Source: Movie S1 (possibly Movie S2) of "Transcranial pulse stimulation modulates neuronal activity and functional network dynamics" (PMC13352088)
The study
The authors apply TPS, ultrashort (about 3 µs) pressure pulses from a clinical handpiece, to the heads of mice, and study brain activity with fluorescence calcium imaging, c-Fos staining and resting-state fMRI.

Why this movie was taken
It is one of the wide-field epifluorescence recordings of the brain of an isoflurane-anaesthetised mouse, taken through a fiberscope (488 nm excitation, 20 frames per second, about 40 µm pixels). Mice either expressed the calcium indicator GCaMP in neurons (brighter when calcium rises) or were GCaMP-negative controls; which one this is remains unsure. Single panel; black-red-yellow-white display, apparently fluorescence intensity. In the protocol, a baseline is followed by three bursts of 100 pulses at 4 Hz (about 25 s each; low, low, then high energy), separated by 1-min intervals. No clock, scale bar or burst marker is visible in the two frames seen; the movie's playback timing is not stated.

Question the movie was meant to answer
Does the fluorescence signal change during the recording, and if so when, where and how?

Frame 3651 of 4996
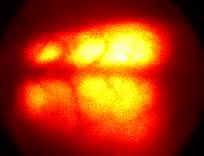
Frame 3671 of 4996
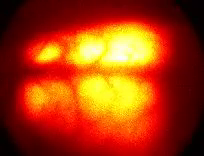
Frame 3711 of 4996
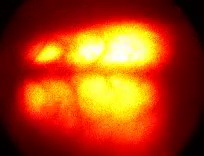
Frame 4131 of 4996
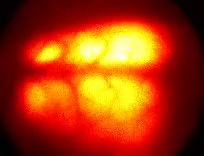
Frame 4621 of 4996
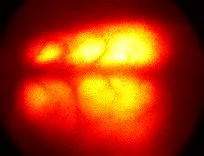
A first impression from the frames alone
A slow, reversible bilateral swell with a different map from the brief bursts. Seen: after many 3–7% bursts of up to about two seconds, the whole dorsal brain brightens to about 21% above rest near 190 s (camera-rate playback) and returns by about 238 s. The gain is about 30% on the midline, 25% in the dim small patches and only about 14% in the brightest patch, whereas bursts favour the far end of the large pairs. Both sides start within about a second. Inference: this is probably not a prolonged burst. Candidates are sustained firing over a wider territory, a change in blood absorption, flavoprotein fluorescence, or a mixture. Display compression in the brightest patch could exaggerate the difference in map.

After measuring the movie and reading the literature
Strong pulses brighten whole brain, unlike brief bursts
During strong pressure pulses the whole top of one anaesthetised mouse's brain slowly brightened and recovered in a pattern unlike its brief bursts; the paper already plots this brightening, and the unusual pattern was clear in only one of three comparable movies.

Two things limit this finding from the start. The distinct map does not repeat in the companion movie that looks like the same mouse, and no haemoglobin-sensitive channel, raw data or pulse log exists to test cause.

What is seen is solid in this movie. Under isoflurane the brain shows brief bright events; ten before the high-energy train share a reproducible posterior-medial map (split-half 0.88), as expected from retrosplenial dominance under deeper isoflurane (PMC11116703). The high-energy window opens with one more such burst. Then, from frame 3646, both hemispheres rise slowly with half-rise times within about a second, peak at 3750-3900, pause at a shoulder and recover by about 4760.

The maps differ here beyond display effects. Between two unsaturated lower patches of equal baseline the posterior/front ratio is 0.95 in the swell and 1.97 in bursts, with 0 of 10 bursts as low, and this holds from rise to late decay. The anterior midline exceeds 10 of 10 bursts at the peak. But the small dim patch is not special (6 of 10), the midline excess fades or reverses late, and the low gain in the brightest patch is partly clipping. Four of four bursts riding on the swell stay posterior-weighted, one slightly below the resting range.

In the other movies, a bilateral sustained rise appears in 2 of 2 further GCaMP+ recordings at the same window and in 0 of 1 GCaMP-negative recording, including its midline. The map result is mixed. S3 is burst-like in the hemisphere without depolarization (r 0.90-0.94). S4 begins burst-like (0.74) and drifts to 0.07. S4 also brightened slowly by 8.1% before the high-energy train, with off-brain glare.

The source paper already plots this trace in Fig 1C and calls it calcium influx. It does not compare maps or correct for haemoglobin in the parts read. The nearest outside study, PMC10690554, reports bilateral non-auditory cortical activation at higher ultrasound pressure and spreading depolarization above that.

My reading: a mainly calcium response associated with high-energy TPS (about 0.6), with blood absorption a live contributor, especially to the midline and perhaps to the map difference itself. Dependence on GCaMP makes flavoprotein and illumination unlikely; heating has the wrong sign. Whether pulses act directly or through sensory and arousal routes is untested. The first reader is right that a slow reversible swell with a different map occurred here; it is one run, its time course is published, and the different map is not a general property of the response.

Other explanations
1) Blood absorption change as the main cause: about 0.2. For: midline and seam excess, slow time course, vessel-like late residuals, map unlike bursts. Against: 1 of 1 GCaMP-negative movie flat including midline, though its autofluorescence may be more superficial and its blood response is unmeasured. A mixture with calcium is likely and could create the whole map difference.
2) Illumination, gel or coupling gain: about 0.1. For: dF nearly proportional to baseline up to about 130 and off-brain halo up 17-23%; S2 and S4 show illumination-like changes at other times. Against: 3 of 3 GCaMP+ at the same time, 0 of 1 GCaMP-negative; halo also expected from scattered brain light.
3) Prolonged burst or up-state: about 0.05 for the main movie (0 of 10 bursts match), but it fits S3 well (r 0.90-0.94) and early S4 (0.74).
4) Spreading depolarization out of view: about 0.03. S3 and S4 have local >100% waves; no front here.
5) Flavoprotein: about 0.02; GCaMP-negative flat.
6) Heating: near zero; ultrasound heating dims fluorescence.
7) Display compression: explains part of the low gain in the brightest patch; does not explain the matched-baseline contrast.

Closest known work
PMC13352088 (source, opened): the same swell as a mean trace, attributed to calcium; no comparison of maps.
PMC10690554 (nearest outside paper, opened in passages): wide-field GCaMP6s in awake deafened mice; higher-pressure ultrasound gives bilateral non-auditory cortical activation, and still higher gives spreading depolarization with about 15% contralateral signal. Same order of events; differs in awake state, waveform and lack of comparison with anaesthesia bursts.
PMC11116703 (opened in passages): retrosplenial coactivation dominates under deeper isoflurane; fits the posterior-medial burst map.
PMC7835516 and PMC13333928 (opened in passages): burst-suppression onset variable or lateral, which does not simply match the posterior focus here.
PMC10871046 (opened): fibrescope GCaMP imaging with ultrasound; thermal dimming, opposite sign.
PMC3885400 (opened): shock wave in rat, spreading depolarization and blood-flow change.
Abstract only: PMC9722264, PMC5003860, PMC3504086.
Left as new: one run in which the TPS-associated swell has a map distinct from the same animal's bursts.

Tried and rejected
Motion, repeated frames, travelling front, and a long burst cluster (main movie only) were rejected. My first idea that the map difference is general was withdrawn after a check: S3 is burst-like. A raw dF correlation of 0.52 between swell and bursts goes against a map difference but follows baseline brightness; normalised and matched values are -0.16 and -0.11. Baseline matching gives positive correlations in S3 (0.55) and S4 (0.47). The GCaMP-negative +3.6% at 1200-1700 is relative to a late baseline in a drifting trace. Not testable: pulse locking, haemoglobin, sham.

